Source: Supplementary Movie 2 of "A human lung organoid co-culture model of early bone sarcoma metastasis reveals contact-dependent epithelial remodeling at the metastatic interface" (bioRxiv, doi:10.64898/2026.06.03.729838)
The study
The authors grow lung organoids from non-malignant paediatric lung tissue, release them from basement membrane extract and add patient-derived Ewing sarcoma or osteosarcoma cells as a single-cell suspension, without added matrix, on tissue culture plates. They use this to study early interactions between tumour cells and lung epithelium.

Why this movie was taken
It is part of the first live-imaging description of the co-culture. It shows a differentiated human lung organoid (brightfield, grey) with Ewing sarcoma cells of the patient-derived model ES-010, which stably express GFP (green marks tumour cells; the organoid is unlabelled). It is one panel, brightfield with the GFP channel overlaid. The file has 94 frames with no printed clock or scale bar. The matching figure series covers 46 h, so frames are probably about 30 min apart, but the interval is not stated. The organoid donor and the identity of the small unlabelled round objects around the organoid are also not stated for this movie.

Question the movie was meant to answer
How do the tumour cells and the lung organoid behave over time when cultured together, and does the position of the green cells or the shape of the organoid change?

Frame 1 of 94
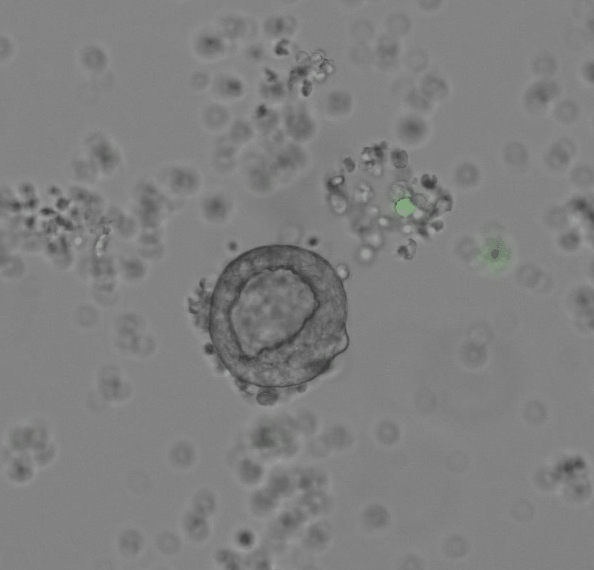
The lung organoid is a closed epithelial sac grown from paediatric lung tissue. In matrix-grown airway organoids, basal stem cells usually line the outer face, while secretory and ciliated cells point their apical surfaces into a fluid- and mucus-filled lumen. This organoid fits that layout: a thick wall with a smooth outer contour surrounds one lumen, whose dark, irregular edge is probably the apical border. The cell types cannot be identified without markers, and the mottled lumen could hold mucus, shed cells or out-of-focus wall.

Freed from basement membrane extract, the epithelium now probably exposes its basal side to the medium and to the Ewing sarcoma cells. Ewing sarcoma often spreads to lung, so the experiment asks whether tumour cells reach, attach to or enter the epithelium, and whether the organoid holds its shape without matrix.

At the start, tumour and epithelium are separate. One rounded GFP-positive cell sits in a loose cluster of unlabelled round bodies, and another lies out of focus farther away; neither touches the organoid. The wall is continuous but uneven, thicker on one side, where a small blister bulges outward. The unlabelled bodies, some stuck to the organoid, could be dissociated or dying cells, or tumour cells with undetectable GFP.

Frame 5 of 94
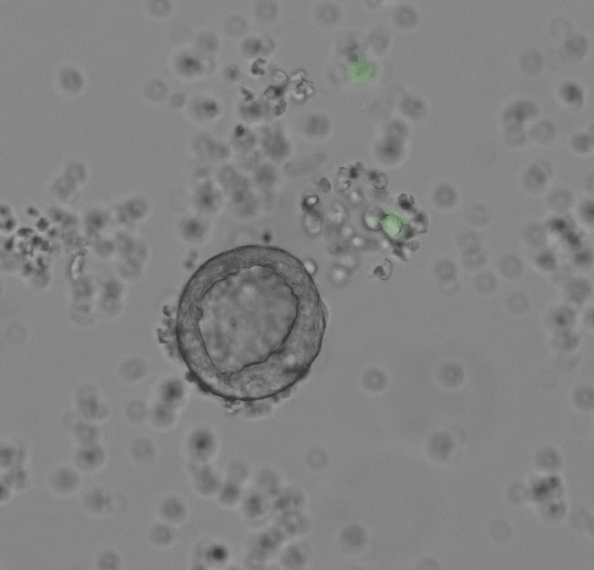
The organoid is inflating. Its outer diameter has grown by about 7%, while the lumen has widened by roughly 20%, and the thick side of the wall has thinned. Growth by cell division would be expected to add wall, so fluid accumulation in the lumen is the likelier driver. In other airway organoids, lumen size and swelling depend on the chloride channel CFTR, with water following the ions (PMC7349680); no transport was measured here. A sealed epithelium can hold that pressure, and this wall stays continuous. The earlier blister flattened within one frame and a lower bulge now sits on the same flank, suggesting a transient surface bleb.

The GFP-positive cell in the cluster shifts slightly against its neighbours and changes outline. Assuming one cell throughout, the second travels on average about half an organoid diameter, or three to four cell widths, per frame past stationary neighbours, ending farther from the organoid. If frames are 30 min apart, that is fast for crawling, so passive drift is likelier. Neither tumour cell has touched the epithelium, so swelling started without visible contact.

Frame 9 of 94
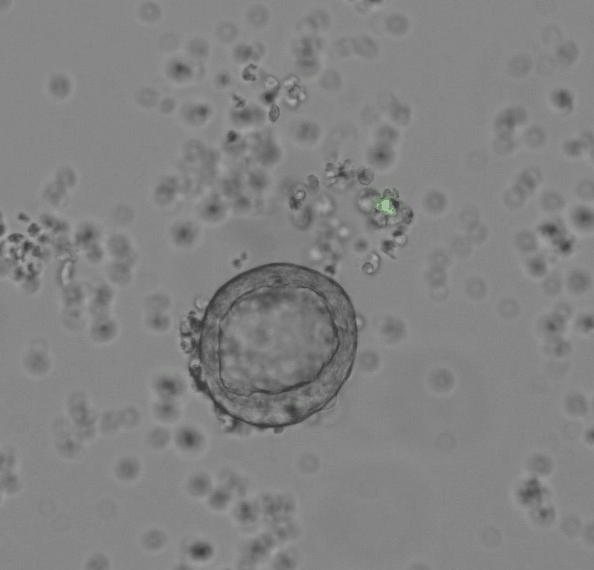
The organoid keeps inflating, and it now moves as a unit. Its outer diameter gains about 7%, and the lumen widens by about 13% along both its long and short axes, so the wall thins on most flanks but stays thick on one. That fits continued fluid filling of a sealed sac whose thicker region yields less.

The whole epithelium also turns by roughly 30° or more after frame 6, then swings partly back at frame 9, and it shifts about a quarter of its diameter past its neighbours. A dark spot in the wall, the thick side and adherent bodies turn together, so this is whole-organoid movement rather than remodelling in place. Cell crawling on the plate or passive rolling of a loosely held sphere could each explain it, and the swing back suggests a loosely held body. Turning may also have contributed to the earlier apparent shift of the bulge.

The clustered GFP-positive cell becomes compact and irregular and moves about one cell width among its neighbours, without approaching the organoid. The distant cell stays put until frame 8, then its GFP vanishes; departure from view or focus, or loss of signal, are all possible. Still no visible tumour–epithelium contact.

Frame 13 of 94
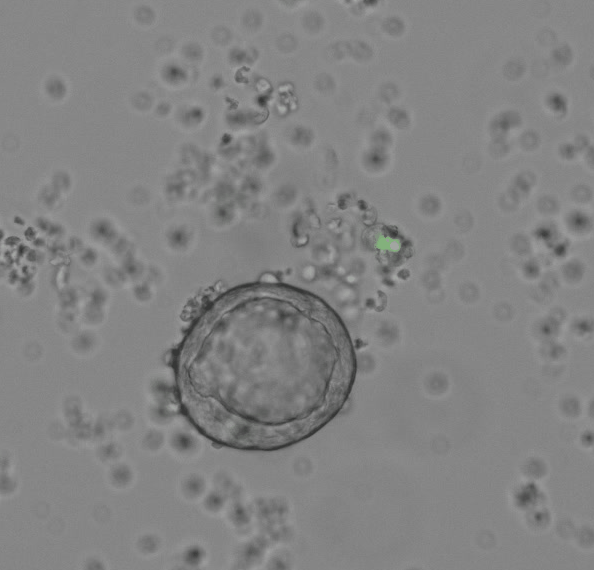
The epithelium continues to stretch around an enlarging lumen. The organoid's mean outer diameter grows by about 6%, while the lumen widens by roughly 9% along its long axis and 15% along its short one, and most of the wall thins. If the organoid is near-spherical, about two-thirds of the added volume is lumen and apparent wall volume rises by only about a tenth, favouring fluid entry over added tissue. The thick flank persists.

The organoid also turns another 30° or so, mainly after frame 10, and moves about an eighth of its diameter away from its starting position. Its wall spot and adherent bodies rotate together, while distant bodies stay put. The GFP-positive cell and its cluster move in the organoid's direction too, circling it by only about 10°. This graded motion suggests partial mechanical coupling, perhaps through mucus, debris or local fluid drag, rather than tumour-cell chemotaxis.

The tumour cell remains compact and changes outline. Its gap to the epithelium narrows only slightly, partly because the organoid has grown, so there is still no visible contact or invasion.

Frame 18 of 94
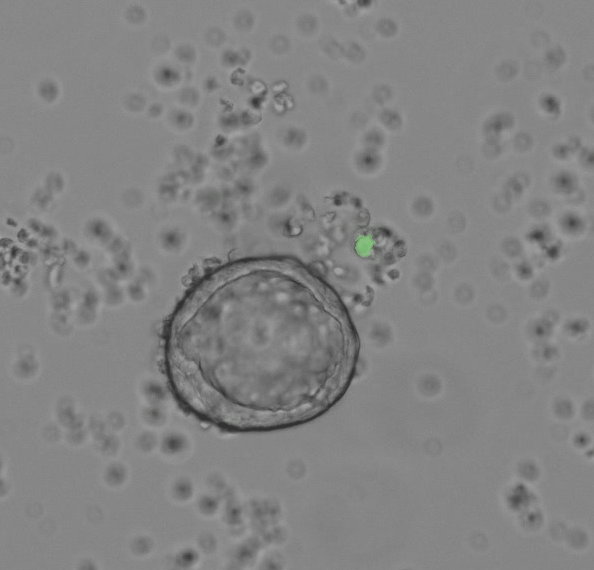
The organoid and the GFP-positive tumour cell draw closer, although they still do not visibly touch. Their gap falls by nearly half, to about a fifth of the organoid's diameter. The epithelium contributes most by moving toward the cluster and swelling, and the tumour cell adds roughly one cell width of its own displacement to the cluster's organoid-facing edge. There it becomes round. It could have crawled or been pulled, and one cell cannot establish chemotaxis.

The organoid turns about 30° further until frame 16, then turns back roughly 20°. The tumour cell swings partly with it both ways, strengthening the case for mechanical coupling. This reversal fits rocking or changing attachments better than steady rotation; crawling remains possible.

Inflation continues at a similar pace: mean outer diameter rises about 6% and the lumen about 10%. Assuming a near-sphere, apparent wall volume again rises by roughly a tenth. Luminal fluid stretching existing tissue still explains most of the change, but some added tissue, or flattening that a sphere estimate would miss, becomes possible. The wall stays continuous and the thick flank persists.

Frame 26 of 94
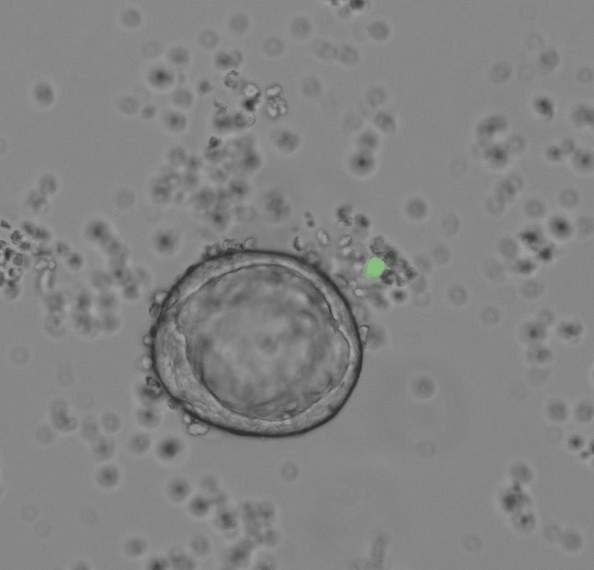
The organoid keeps inflating as a sealed sac, at a rate similar to or slower than before: outer diameter grows by roughly 8% and lumen by about 10%. The wall no longer thins clearly. Added epithelial material is possible, but turning an uneven wall through the focal plane could give the same result, so this interval neither confirms nor excludes stretching alone. The angular flank rounds out, as expected under internal pressure.

The organoid rocks slightly, then turns about 20°, mostly after frame 23, carrying its thick side and adherent bodies with it, with little net displacement. The tumour cell swings about 10° around it in the same direction, with its cluster. This again favours mechanical coupling over directed migration, although the cell also changes outline and may be active.

The gap narrows to roughly a sixth of the organoid's diameter, mainly because the epithelium expands. No contact is visible between the tracked tumour cell and the wall. From about frame 24 a pair of pale, weakly GFP-positive bodies sits on the outer face of the opposite flank; they could be tumour cells, fragments or bright debris, and they do not enter the wall.

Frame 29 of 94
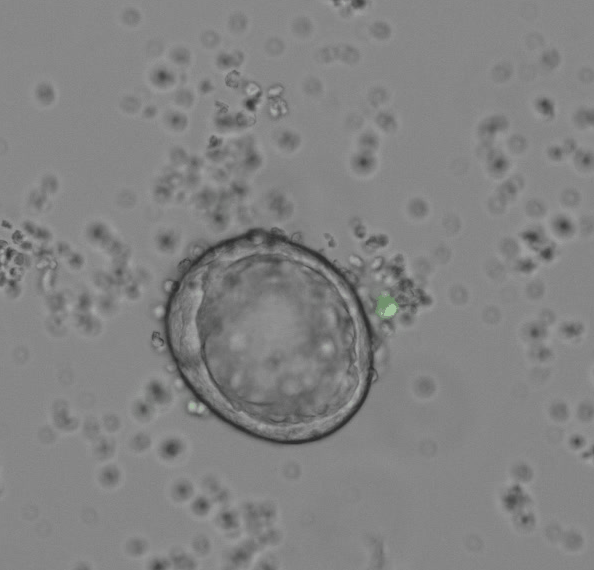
The tumour cell comes close to the lung epithelium, mostly because the organoid expands and moves toward it. Their gap falls from about a sixth of the organoid's diameter to less than half a tumour-cell width, nearly all by frame 28. Direct contact is still not clear, although a fine protrusion would be hard to see.

The organoid turns about 20–25°, mainly after frame 27. The tumour cell swings about 17° around it, with its cluster. This stronger co-movement suggests tighter mechanical coupling, perhaps through mucus or debris, and gives no evidence for chemotaxis.

Inflation continues: the outer diameter grows by about 3% and the lumen by about 5% in three frames, close to the earlier rate, and the wall remains continuous. The pale, weakly GFP-positive bodies on the opposite flank turn with the wall, which suggests that they are attached to it.

The tumour cell's GFP signal, uniform at first, becomes dimmer and then splits into bright and dim regions. Shape change, defocus, early damage or overlay thresholding could each produce this, so neither division nor death can be called.

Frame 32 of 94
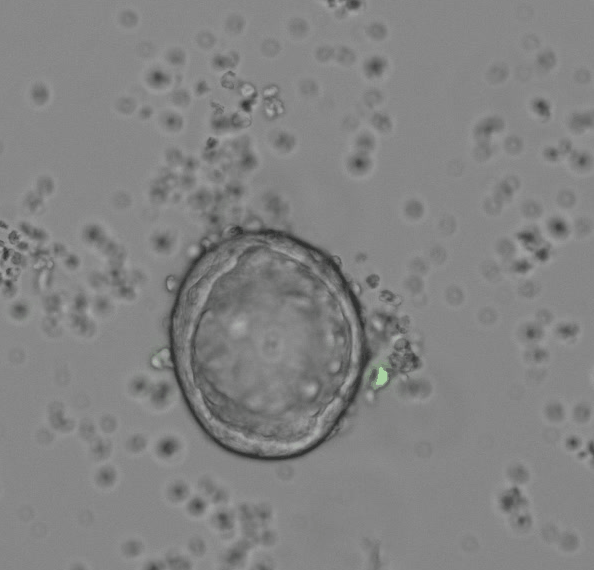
The lung epithelium turns steadily as a unit, about 35° over the interval, carrying its thick flank and long axis round with little net displacement. It also keeps inflating at about the earlier rate, with outer diameter and lumen each gaining roughly 3% while its elongation barely changes. Over hours, such sustained turning suits collective crawling or slow rolling; propulsion by exposed cilia is usually faster.

The GFP-positive tumour cell and its cluster follow the same arc by about 30°, slightly behind the wall. Near-matching motion strengthens mechanical coupling, perhaps through the hazy material between cluster and wall. The cell remains within about half a cell width of the epithelium, without clear contact or invasion.

Its GFP becomes a smaller, brighter patch beside a dark body with a faint GFP rim. Contraction, early damage or overlap with an unlabelled cell could explain this.

On the opposite flank, the small, weakly GFP-positive bodies still travel with the wall. Their persistence suggests attached tumour cells or fragments, though bright refractile debris could mimic this; their signal is weakest at the end.

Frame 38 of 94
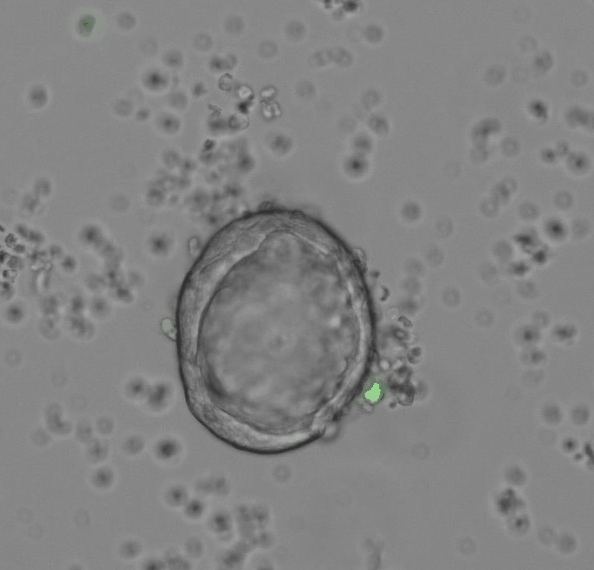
The tumour cell reaches the organoid surface, closely enough that contact with the outer epithelial face is now probable. Its main move comes after frame 35, when it swings round the wall with its cluster and sends a faint GFP-positive extension toward the epithelium. By frame 37 this seems to meet the wall. At frame 38 the cell is compact again and slightly back along its arc, so firm adhesion is unproven, and GFP does not enter the wall.

The organoid turns only 10–15°, similar to the tumour cell's net swing, so co-transport explains much of the movement. Luminal growth stalls here for the first time: the lumen keeps its size while the organoid's long axis lengthens by about 6% and its width gains only about 2%, without wall thinning. Added tissue or rolling of an uneven sac fits this better than further fluid filling.

The weakly GFP-positive bodies opposite brighten again and still travel with the wall, strengthening attachment but not their identity. A defocused GFP-positive cell appears far away and shifts about a third of an organoid diameter in one frame, by drift or fast crawling.

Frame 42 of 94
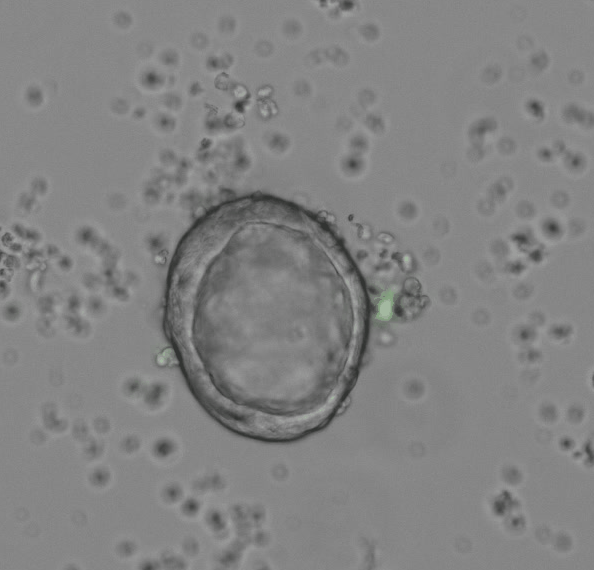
The lung organoid reverses its turning and swings back by 20–25°, judged by its thick flank and the bodies stuck opposite. The GFP-positive tumour cell circles back with it by about 35°, without holding firmly to the wall. The neighbouring unlabelled cluster also travels back about 30°, so the tumour cell is probably being carried with it, although crawling could add to its lead. A shared reversal fits mechanical coupling and rocking better than tumour-cell migration with a direction of its own.

At frame 39 the tumour cell spreads and appears to touch the outer epithelial face. It then becomes a bright core with a fainter surround, leaving a gap of up to about half a cell width. The probable contact noted earlier therefore did not become lasting adhesion, at least in this focal plane, and the wall remains continuous with no sign of GFP-positive cells entering.

The organoid grows only about 1%, too little to separate inflation from tilting. The weakly GFP-positive bodies still ride on the wall. The distant GFP-positive cell moves about half an organoid diameter by frame 39, near the field edge, then is no longer visible.

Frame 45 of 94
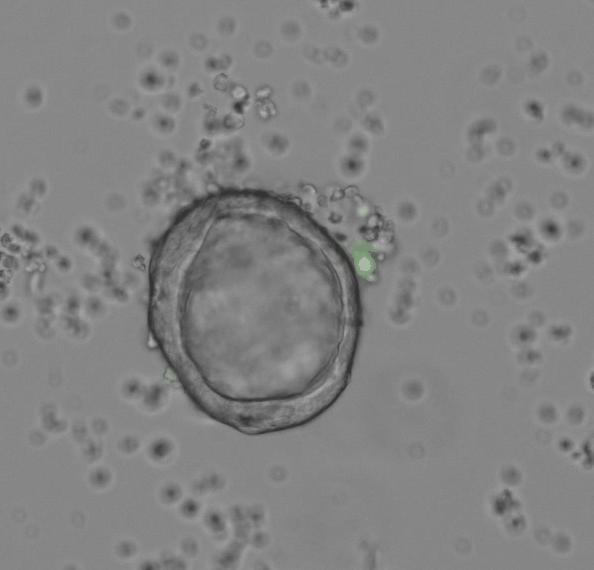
The tumour cell and the epithelium turn together almost as one unit. The lung organoid pauses, then turns about 10–15° after frame 43, carrying the weakly GFP-positive bodies on its far flank. The tumour cell swings about 20° over the same period, and the unlabelled cluster swings slightly more. This near-match fits tethering or a shared drag better than independent migration.

The tumour cell stays against the outer epithelial face. Its bright core becomes rounder, and its fainter surround meets the wall, so contact is again probable, although blur could bridge a narrow gap. A smaller GFP-positive body travels within the cluster and may be a second tumour cell or a fragment.

The wall briefly peaks beside the tumour cell at frame 43, then smooths. Pulling by the cell is possible, but so is an uneven wall rolling through focus. The organoid becomes slightly rounder without clear net growth, so inflation seems to have stalled. The wall stays continuous, with no visible invasion.

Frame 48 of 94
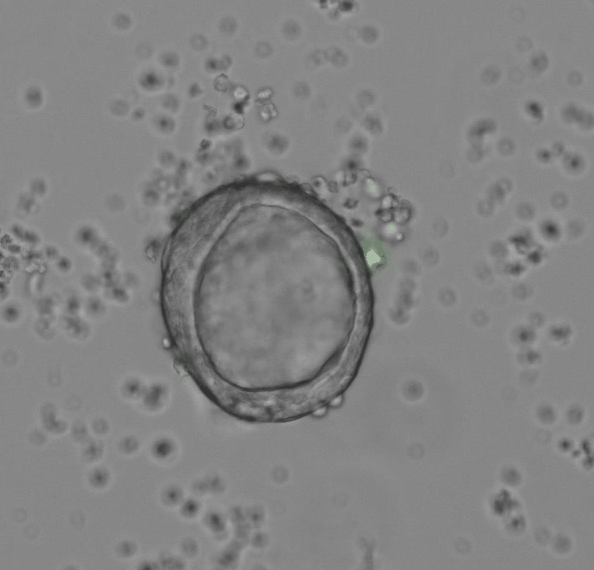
The lung organoid stops turning in plane and instead shifts bodily toward the neighbouring cluster by about 7% of its diameter, mostly between frames 46 and 47. The GFP-positive tumour cell and cluster move a similar distance, while bodies farther away stay put, so the whole assembly still travels as a coupled unit. A faint veil appears at the outer face on the side away from the cluster, absent at frame 44 and clearest at frame 48. It is probably the first thin epithelial edge gripping the plate, although mucus could look similar; its place at the trailing side means it need not be what drives the shift. Bodies also appear on the wall opposite the leading side at frame 48, and a dark wall spot fades, as slow out-of-plane rolling or fresh surface blebs could explain.

The tumour cell keeps its place on the outer epithelial face. It stretches along the wall at frame 46, then becomes compact and angular. Maintained apposition during this shift makes attachment more plausible, but trapping within the cluster could also hold it there, and no GFP enters the wall.

The outer diameter and lumen barely change, supporting stalled inflation of a still-sealed sac.

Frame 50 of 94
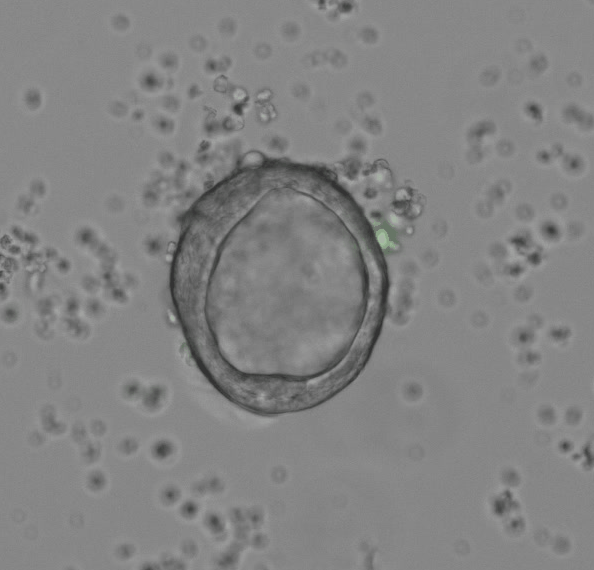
The lung epithelium keeps shifting as a unit toward the cluster, by another 8% or so of its diameter, spread evenly over both frames and with little in-plane turning. The GFP-positive tumour cell moves about as far and keeps its place on the outer wall, and the weakly GFP-positive bodies on the far flank also stay with it. Continued shared transport favours attachment or trapping over independent migration.

The tumour cell stretches along the wall at frame 49, then shows a bright core with small projections, consistent with active shape change. Faint GFP overlapping the wall edge could be blur, so invasion is not shown.

The thin veil on the side away from the cluster persists while the tumour cell still lies outside, so if it is spreading epithelium, the spreading does not wait for tumour-cell entry.

The organoid gains about 2% in mean outer diameter, mostly along its long axis. The lumen lengthens without widening and becomes pear-shaped with a flatter base. Out-of-plane rolling of an uneven sac could explain this, and so could renewed swelling. Two surface bodies vanish by frame 49 and a clear, round blister appears at frame 50: a bleb or material rolling into focus. The wall stays continuous.

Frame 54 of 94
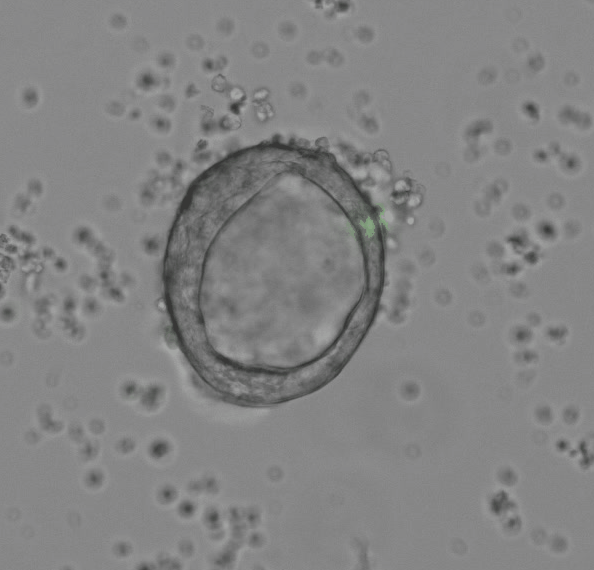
The GFP-positive tumour cell has moved from beside the lung epithelium to a position that overlaps its wall, the strongest hint of entry so far, though not proof. At frame 51 its bright core sits on the outer edge. At frame 52 its GFP collapses to less than half, leaving a trace at the outer edge, and a faint patch then appears over the wall at frame 53 and brightens by frame 54, reaching from just outside to the luminal border. The cell could be squeezing between epithelial cells, crawling over or under the curved surface, or being carried there by out-of-plane rolling. Dimming followed by recovery is what passage through or behind the wall should look like. However, the signal also halved for single frames earlier, while the cell was clearly outside, so the dip cannot by itself separate these routes. The outer contour shows only a slight irregularity there, with no breach.

The organoid shifts about 5% of its diameter, taking the cluster along, but the tumour cell also moves roughly one core width inward relative to the wall, so shared transport alone is not enough. The organoid grows by about 3%, and the lumen lengthens by about 6% without widening and narrows to a point at one end. The blister is gone by frame 51, and another lasts one frame elsewhere, favouring transient blebs.

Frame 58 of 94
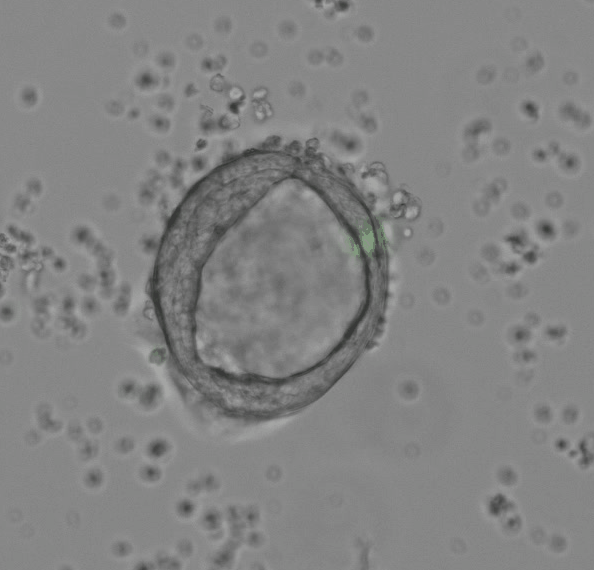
The tumour cell stays over the epithelial wall for all four frames instead of slipping back outside, so its inward shift looks sustained. The organoid moves about 5% of its diameter and the cluster follows, and the GFP core travels nearly the same distance, now riding with the wall. Its signal becomes larger and brighter, and from frame 56 more of it crosses the luminal border. This could be a cell flattening within the epithelium or reaching the lumen. However, GFP extends past both faces of this thin wall, which also fits a cell pressed above or below the curved surface with out-of-focus light. No gap opens in the wall, so entry remains unproven.

The organoid widens by about 6% and lengthens by only about 2%, with a similar gain in the lumen. Renewed fluid filling or tilting could explain this. The weakly GFP-positive body on the far flank becomes distinct and round on the outer face. A faint veil grows beside it, perhaps mucus or spreading cells.

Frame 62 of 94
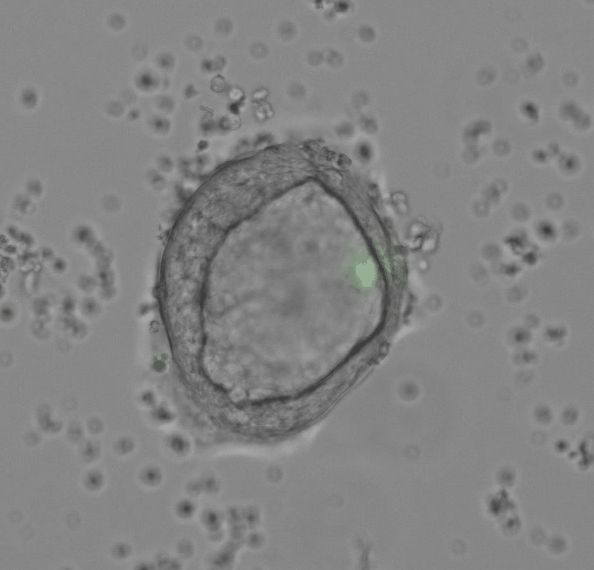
The tumour cell has shifted from over the epithelial wall to just inside the luminal border, the strongest evidence for entry so far. Its GFP straddles the border at frame 59, lies mostly on the luminal side by frame 60, and gathers into a bright, rounded core from frame 61, leaving only a faint patch over the wall. The core moves about its own width inward relative to the wall while the unlabelled cluster stays outside, so the two are no longer carried alike. Squeezing between epithelial cells with a trailing part fits this. Still, a cell above or below the curved sac could look the same: the GFP is soft-edged, no sharp cell outline appears there, and changing wall texture suggests some tilting.

The organoid and lumen both enlarge by roughly 6–10%, more along the long axis, so swelling has probably resumed, with tilting contributing. The wall shows no breach, so any passage left the epithelium sealed at this resolution.

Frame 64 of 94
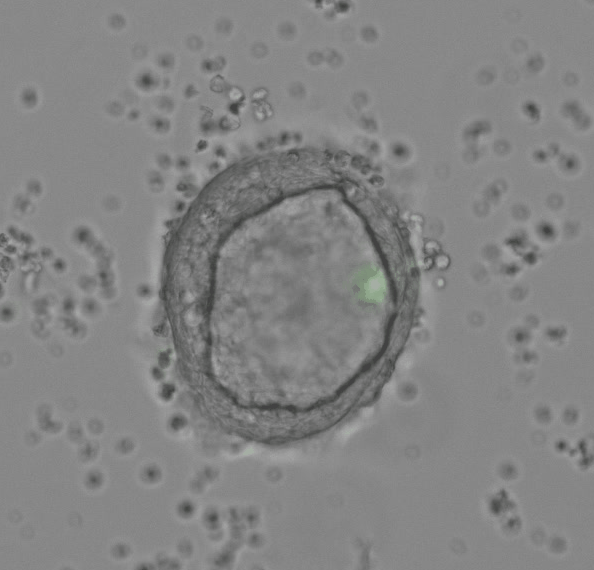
The tumour cell keeps its position just inside the luminal border while the lung epithelium shifts and turns slightly, which fits a cell attached to the inner wall better than one floating in luminal fluid. The organoid turns by no more than about 5° and shifts about 3% of its diameter, and the bright GFP core swings about 5° without clearly moving inward or outward. A cell pressed to the curved surface above or below the focal plane would also move along, so this does not prove luminal entry.

The faint GFP patch over the wall shrinks to a trace near the outer edge. This could be a trailing part being withdrawn or moving out of focus. The remaining GFP is soft-edged and spreads farther on the luminal side.

The organoid becomes rounder: the lumen gains about 6% in width and almost nothing in length, so it is still enlarging, by fluid entry or by flattening. Clear, round vesicle-like spots appear in the thick wall, while bodies disappear from the opposite flank, consistent with rolling. The wall remains continuous.

